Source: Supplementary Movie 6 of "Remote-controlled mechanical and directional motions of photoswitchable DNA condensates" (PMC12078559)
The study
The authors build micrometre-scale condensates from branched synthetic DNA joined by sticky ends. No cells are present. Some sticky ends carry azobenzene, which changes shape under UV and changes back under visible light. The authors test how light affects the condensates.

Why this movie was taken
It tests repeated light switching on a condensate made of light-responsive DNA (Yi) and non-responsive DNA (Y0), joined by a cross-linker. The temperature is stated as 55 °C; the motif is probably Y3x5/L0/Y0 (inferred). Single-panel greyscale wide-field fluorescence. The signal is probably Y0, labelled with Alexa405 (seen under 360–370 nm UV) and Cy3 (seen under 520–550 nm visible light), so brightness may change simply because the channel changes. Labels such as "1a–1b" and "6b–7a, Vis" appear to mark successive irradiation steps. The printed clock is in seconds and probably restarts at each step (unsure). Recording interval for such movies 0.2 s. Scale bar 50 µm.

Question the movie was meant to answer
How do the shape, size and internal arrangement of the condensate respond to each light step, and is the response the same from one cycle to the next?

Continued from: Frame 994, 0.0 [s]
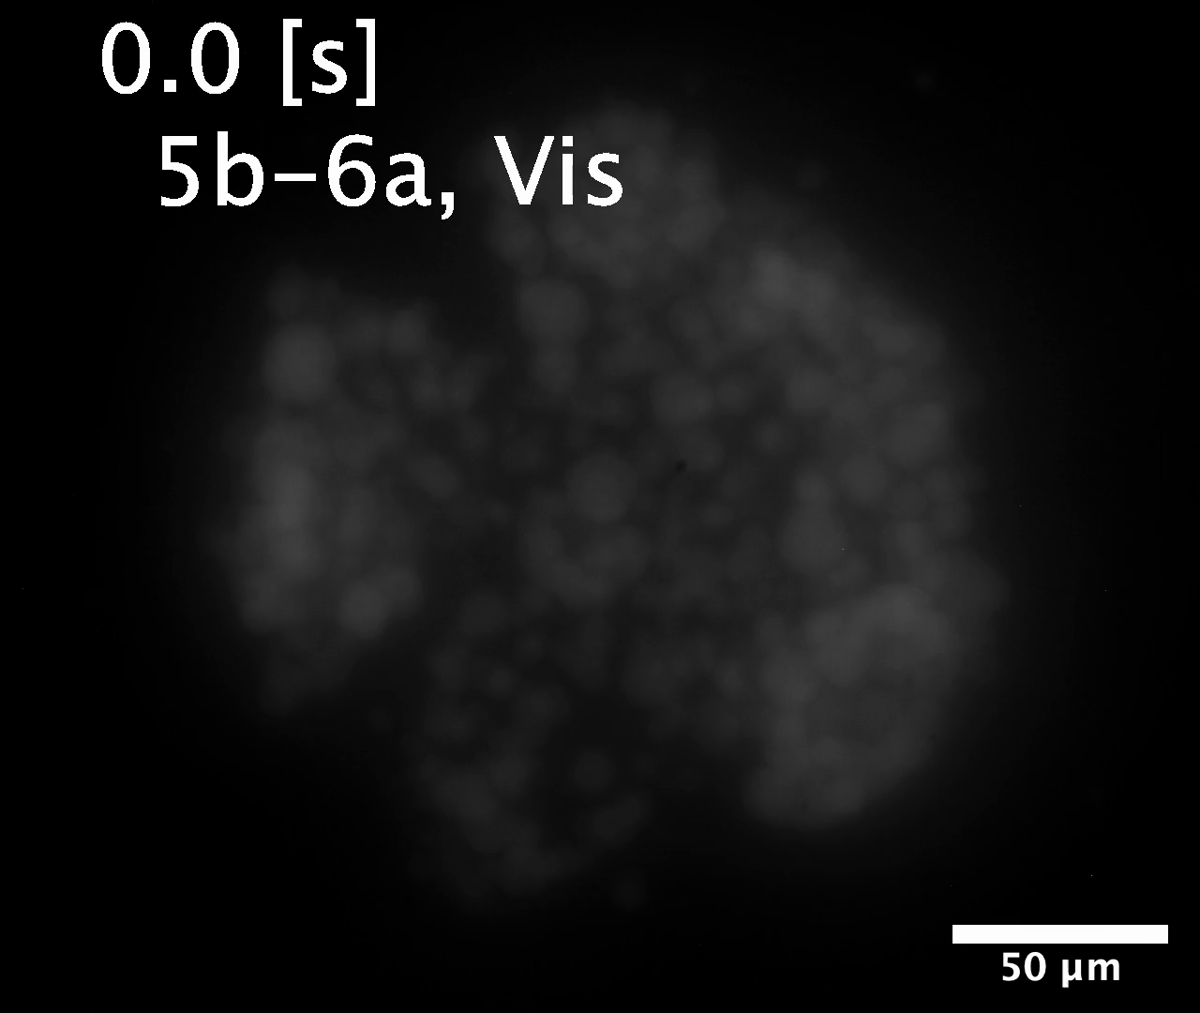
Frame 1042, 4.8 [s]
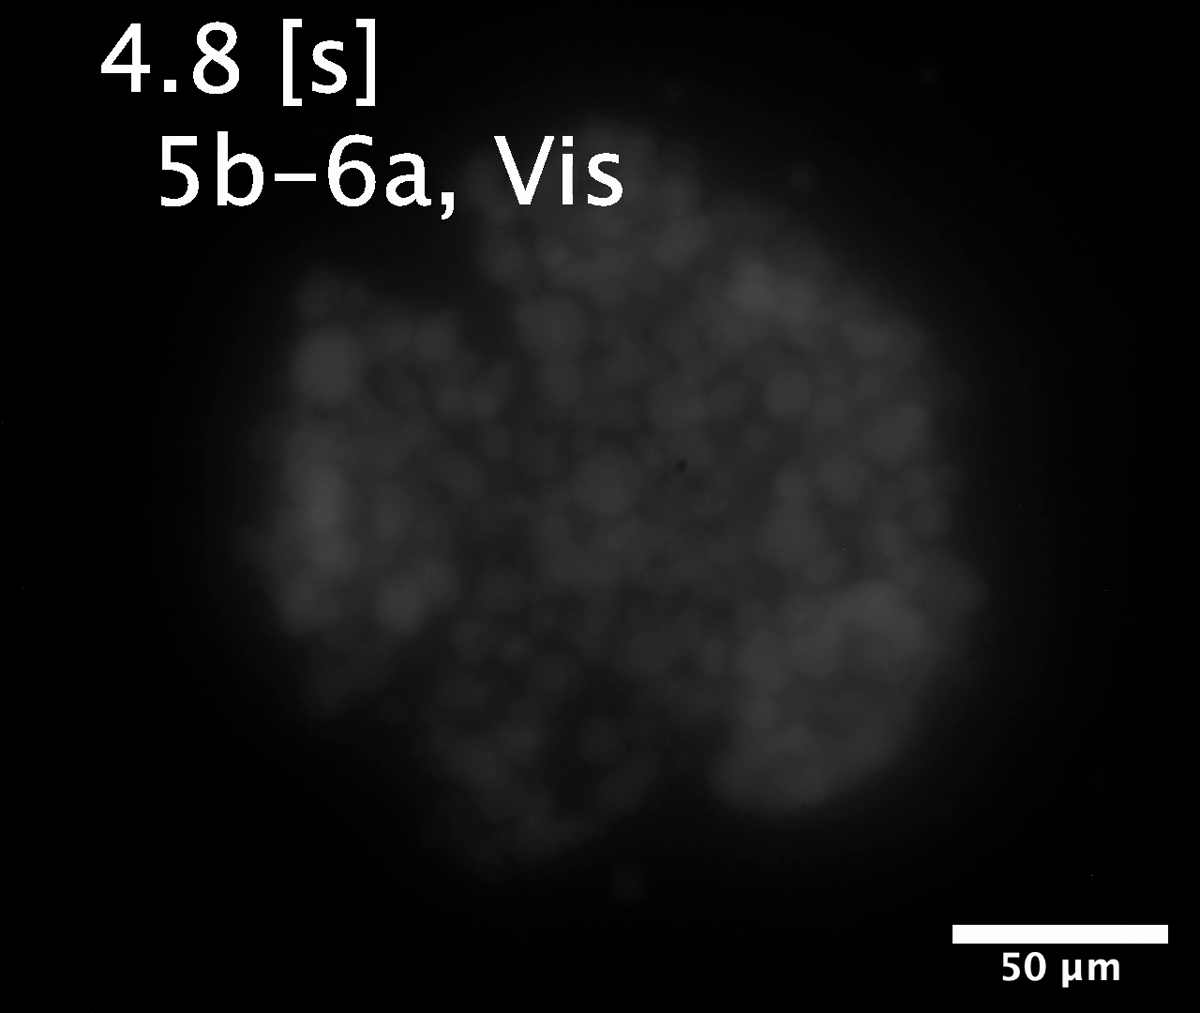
Visible light is pulling the loosened network together a fifth time, probably as trans azobenzene lets Yi ends re-pair and the matrix expels water. The condensate narrows from about 180 µm to 166 µm by 4.8 s, with over half of the large flank domain's inward shift done by 2.4 s. In the fourth cycle it fell from 187 to 168 µm within 3.0 s, so contraction now looks slower as well as starting from a smaller swelling.

The weak seams close most. The gap between the lower raft and its neighbouring cluster shrinks from about 24 to 14 µm, while the flank domain ends at 0.93 of its former distance from the central body. An isolated grain just beyond the lower rim barely moves, although the rim beside it retreats about 7 µm. This supports pulling through a connected matrix rather than bulk inward flow; the grain has probably lost its links.

The central body remains round, so its neighbours are probably not yet squeezing it.

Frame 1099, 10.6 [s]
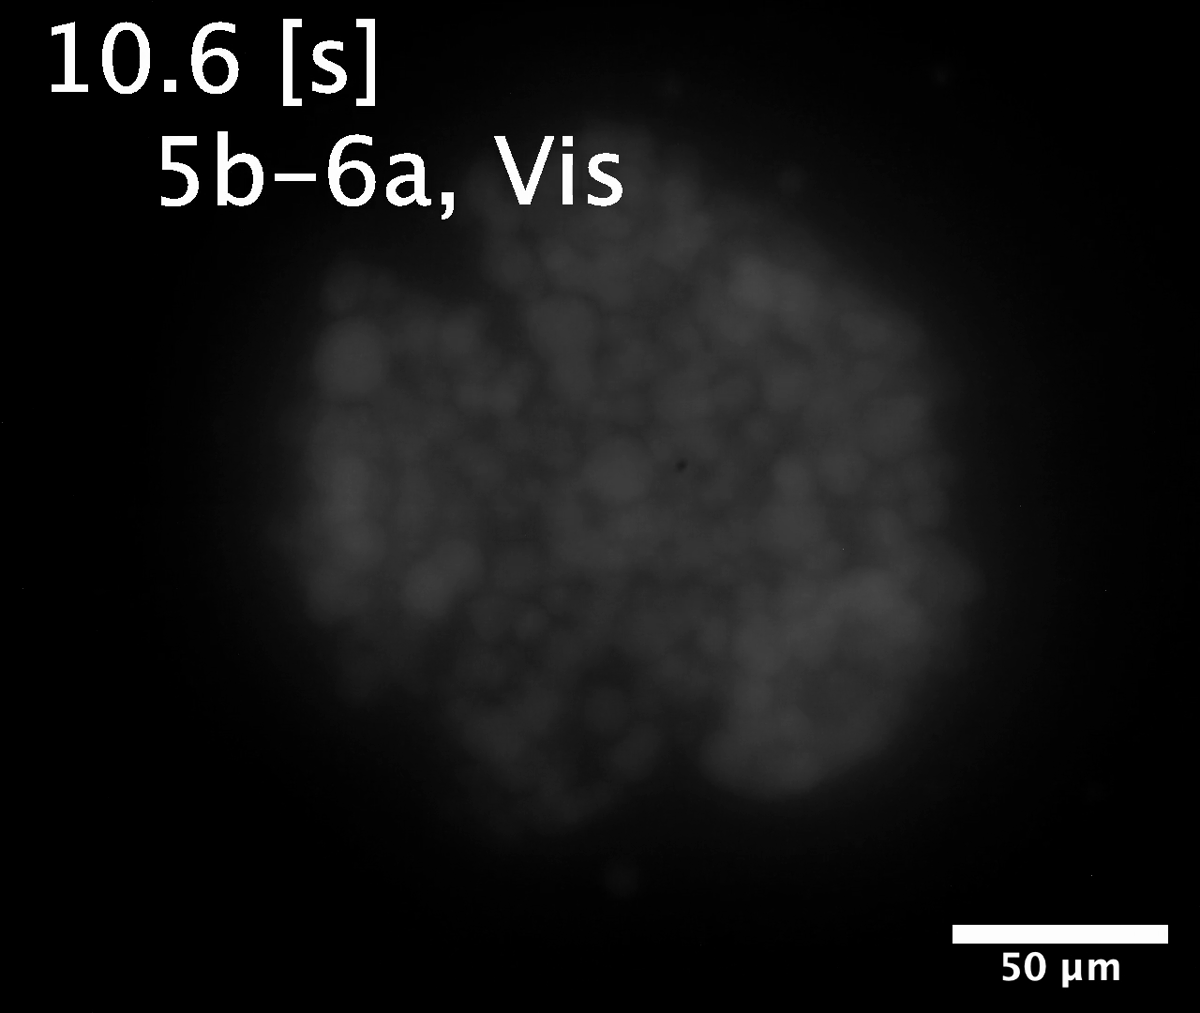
Visible light is still drawing the network together as trans azobenzene probably keeps restoring Yi bonds, but contraction is slowing. The condensate narrows from about 166 to 159 µm in 5.8 s, less than half its earlier average rate. It had reached 154 µm by 9.0 s in the fourth cycle, so the fifth recovery still lags.

Shrinkage is lopsided: the flank with the large domain moves inward about 6 µm and the central body follows by roughly 4 µm, while domains on the opposite upper flank barely move. Local anchoring or a stiffer network there could explain this. The isolated grain beyond the lower rim shifts only about 2 µm as the nearby rim withdraws about 7 µm, arguing against whole-field drift and again favouring pull through a connected matrix.

The gap beside the lower raft narrows from about 14 to 10 µm but stays open. The central body remains broadly rounded, so any squeezing is still slight.

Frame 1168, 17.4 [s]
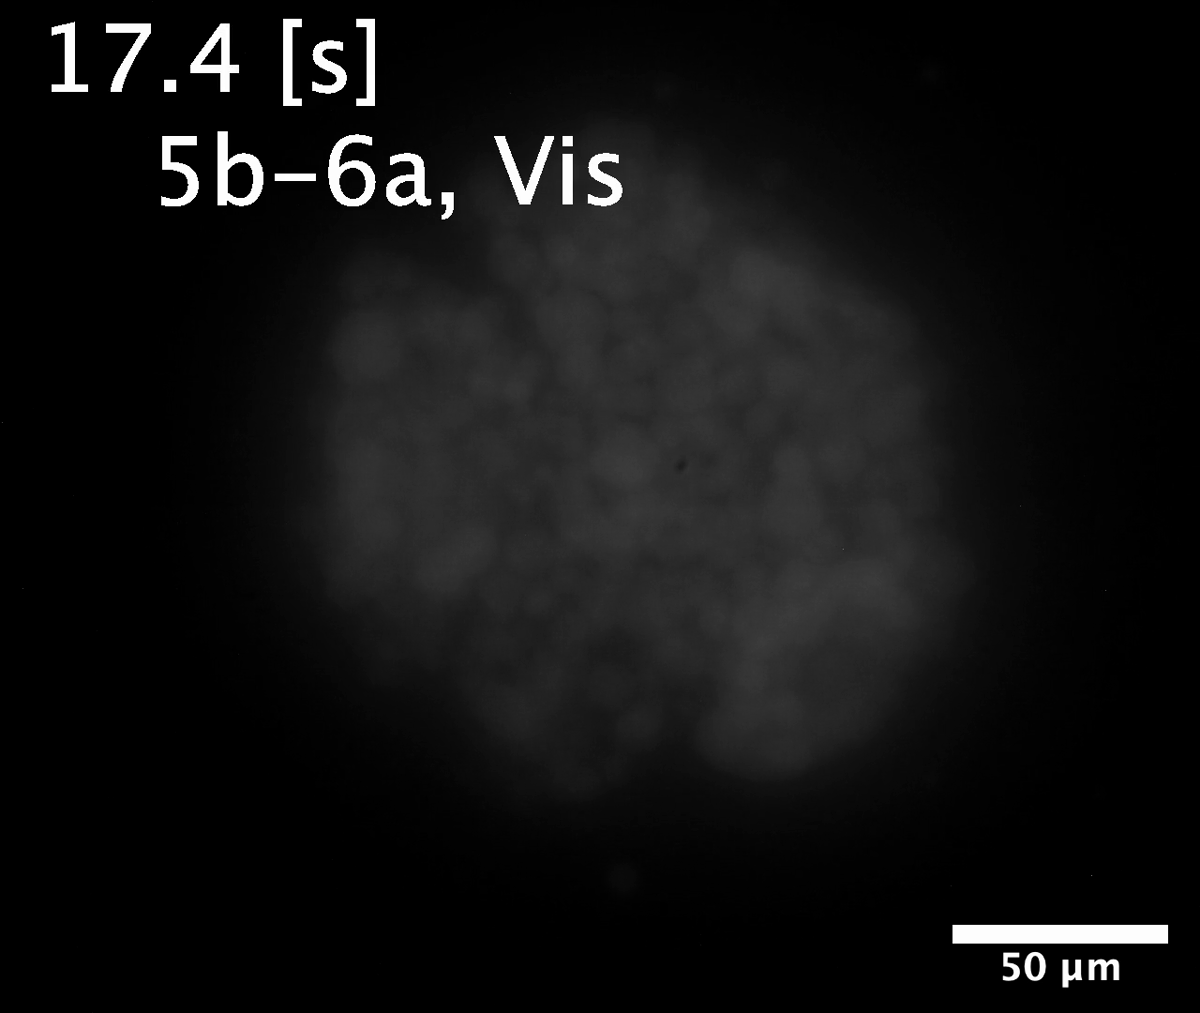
The network is still tightening as trans azobenzene probably keeps re-forming Yi bonds, but now only by slow creep. The condensate narrows from about 159 to 153 µm over 6.8 s, with no sudden steps. The fourth recovery had reached 148 µm by 18 s, so the fifth still lags and compaction may be unfinished.

The lopsided pull persists. The large flank domain and the touching pair near the lower flank each shift about 5 µm inward, the lower rim withdraws about 8 µm, and the central body follows by roughly 3 µm, while the opposite flank hardly moves. The isolated grain stays within about 1 µm, again arguing against drift.

Domains keep their neighbours and the notch beside the lower raft stays open, so its separated edges have not re-bonded. The domains lose contrast late, especially along the large-domain flank. Dimmer illumination or Cy3 bleaching plus some defocus could explain this, so it is not evidence that Y0 is mixing into the matrix.

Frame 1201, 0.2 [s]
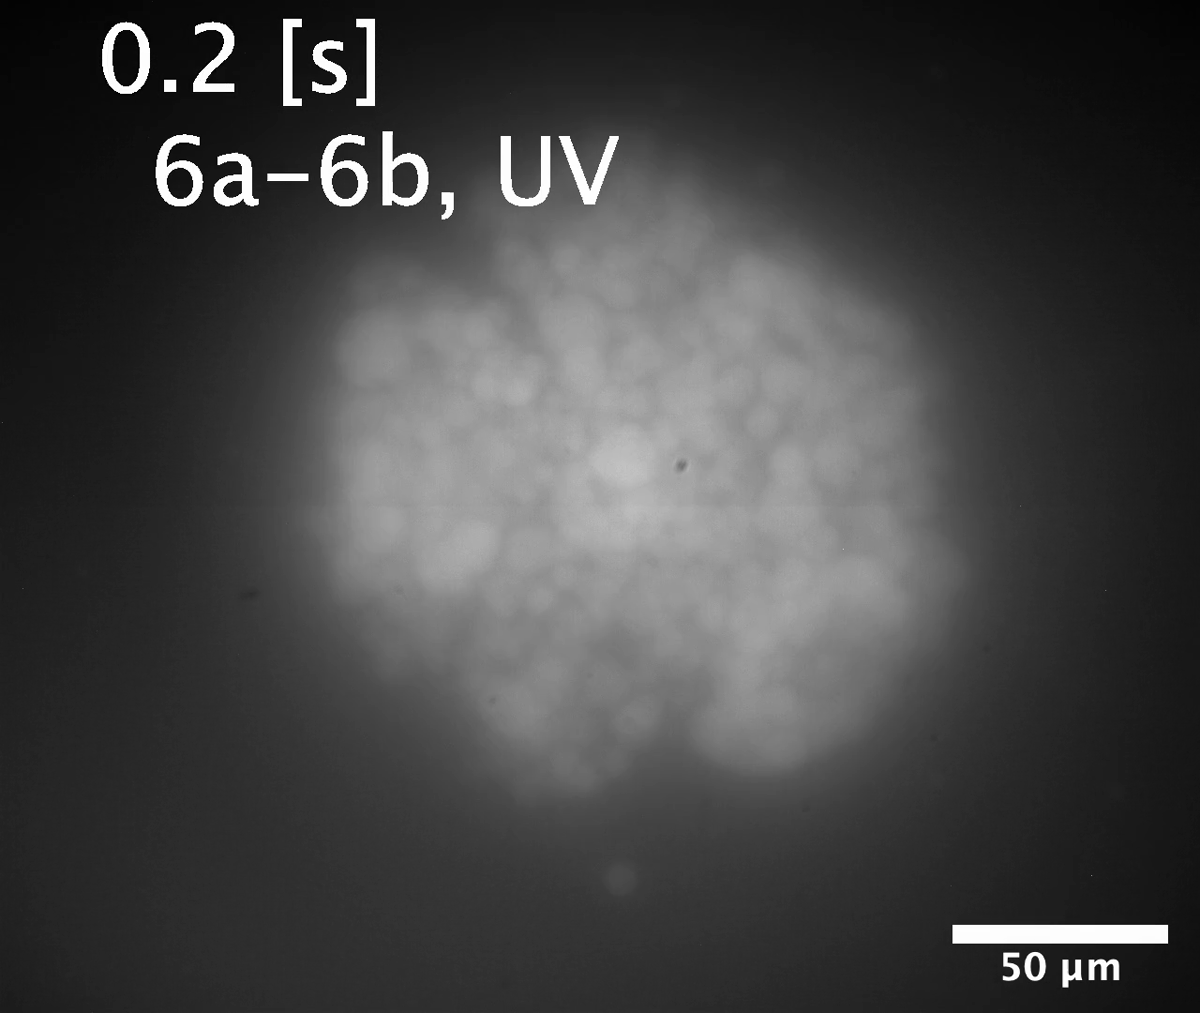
The network is still creeping inward at the end of visible light, and the sixth UV step has not yet visibly loosened it. From 17.4 to 20.4 s opposite sides each move inward by a little under 1 µm, so the domains draw together by a further 1.2% or so, leaving the condensate about 150 µm across. That is about 0.4% per second, close to the rate just before and a fifth of the rate when this recovery began. Visible light is therefore probably still re-forming a few Yi bonds, against a network that has become dense or stiff enough to drain slowly.

The notches beside the top lobe and lower raft remain open, so the sixth cycle inherits the same weak seams. The touching pair near the lower flank again looks like one oblong body; renewed swelling will show whether it has fused.

The brightening is probably the switch to Alexa405. The same domains reappear clearly, which argues against Y0 mixing into the matrix. The centre is now brightest, whereas the lower raft stood out under Cy3; uneven illumination or Cy3 bleaching explains this better than DNA moving.

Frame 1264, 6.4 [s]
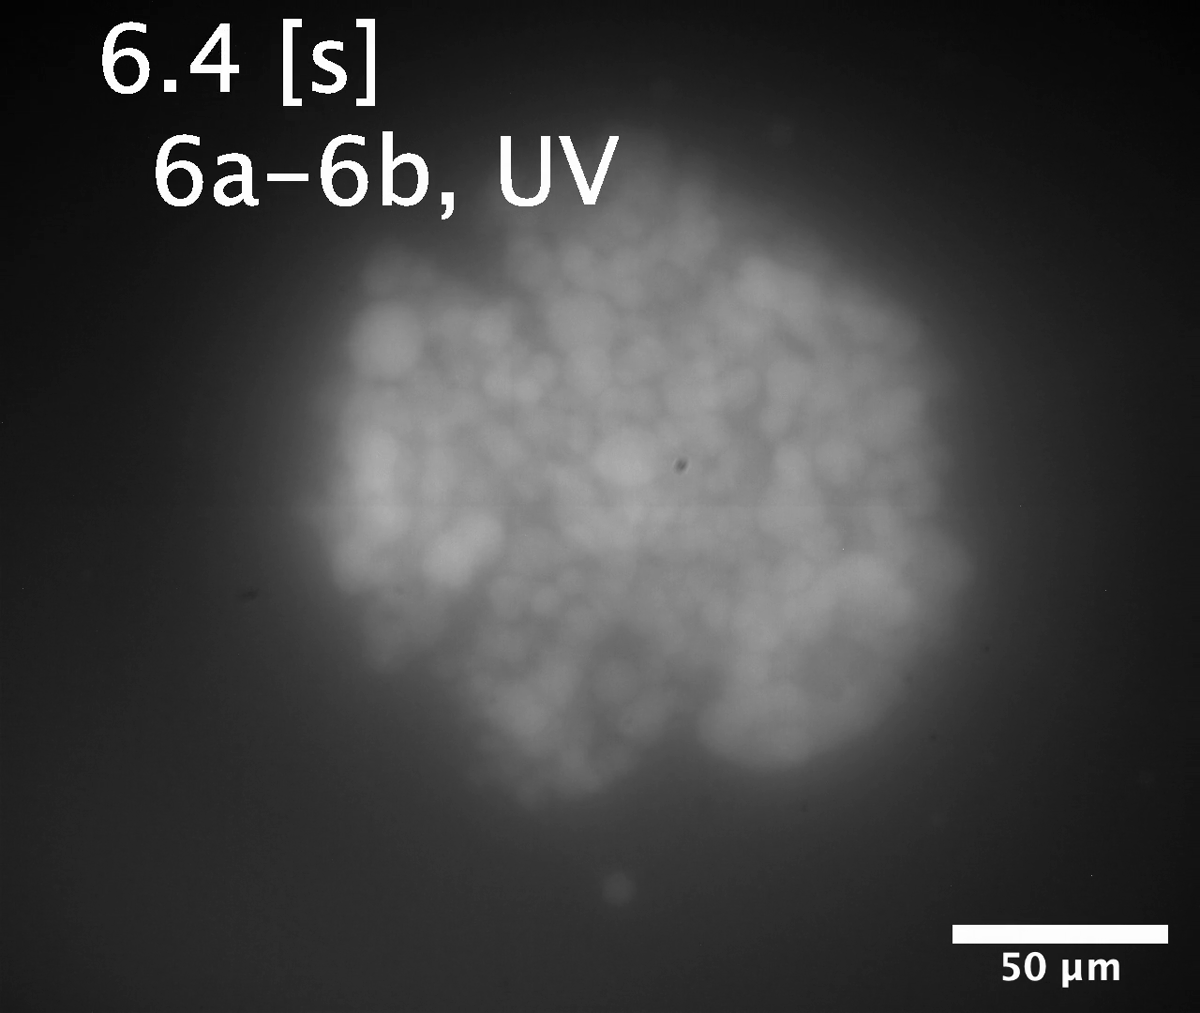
UV no longer loosens the Yi network appreciably: by 6.4 s of the sixth step the condensate is still about 150 µm across, whereas the fifth had reached 168 µm by 4.4 s. Swelling has therefore weakened sharply, not merely slowed. The inward creep of about 0.4% per second seen under visible light also stops, with domain spacing constant to within about 0.2% over the whole step, so UV may still open enough Yi bonds to offset contraction, or contraction may simply need visible light. Too little UV, fewer azobenzenes switching, slight cooling or lasting changes to the network could each leave enough Yi bonds closed to stop water entering.

Recognisable domains shift by only about 1–3 µm, without a common outward direction; the oblong body near the lower flank even edges inward while the central body holds its place. The notches beside the top lobe and lower raft become clearer but hardly widen. The oblong body stays joined, but with so little stretch this cannot test fusion.

Domains and gaps gain contrast, and the centre fades relative to the large-domain flank. A focus change and Alexa405 bleaching or shifting illumination probably explain this better than Y0 moving between domains.

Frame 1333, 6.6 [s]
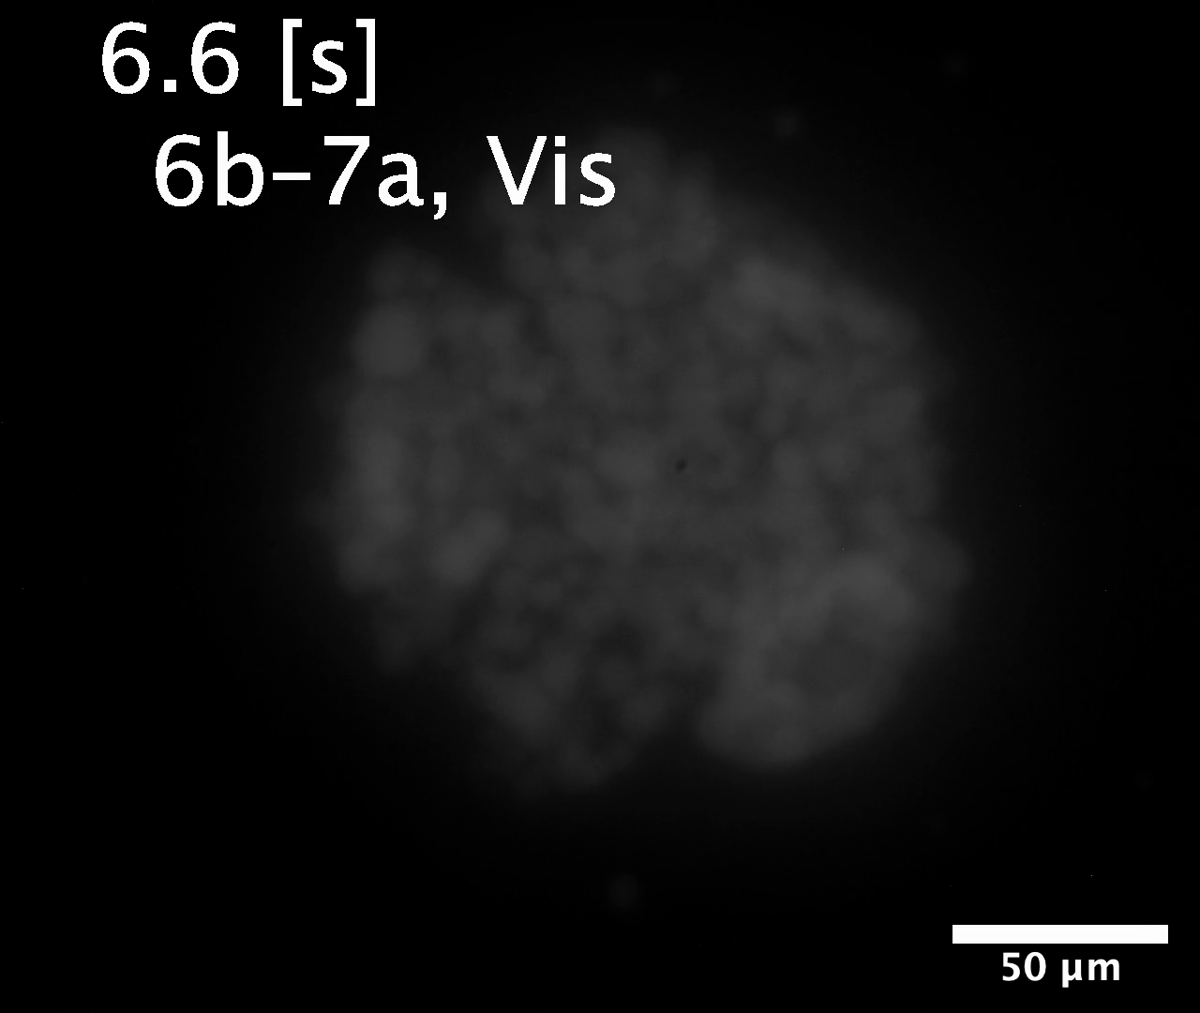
The network resumes contracting under visible light even though the sixth UV step left almost no swelling to reverse. Over 6.6 s the domains draw together by about 2%, at 0.3–0.4% per second, much more slowly than at the start of earlier recoveries. The large flank domain and the oblong body each move about 2–2.5 µm inward, the lower rim withdraws nearly 2 µm and the centre follows by about 1.5 µm, while the opposite flank hardly moves. This continues the lopsided creep that ended the fifth recovery. The small jump of about 1 µm at the switch to Cy3 carries the large flank domain outward, not inward, so a channel offset does not explain the contraction.

Visible light therefore probably still restores trans azobenzene and adds Yi pairings. Either the last recovery was incomplete, or the matrix relaxes slowly once UV stops holding bonds open. The notches beside the top lobe and lower raft stay open, so more visible light alone does not heal these seams here. The oblong body stays joined, with fusion still untested. Domains remain distinct, so Y0 shows no sign of mixing into the matrix.

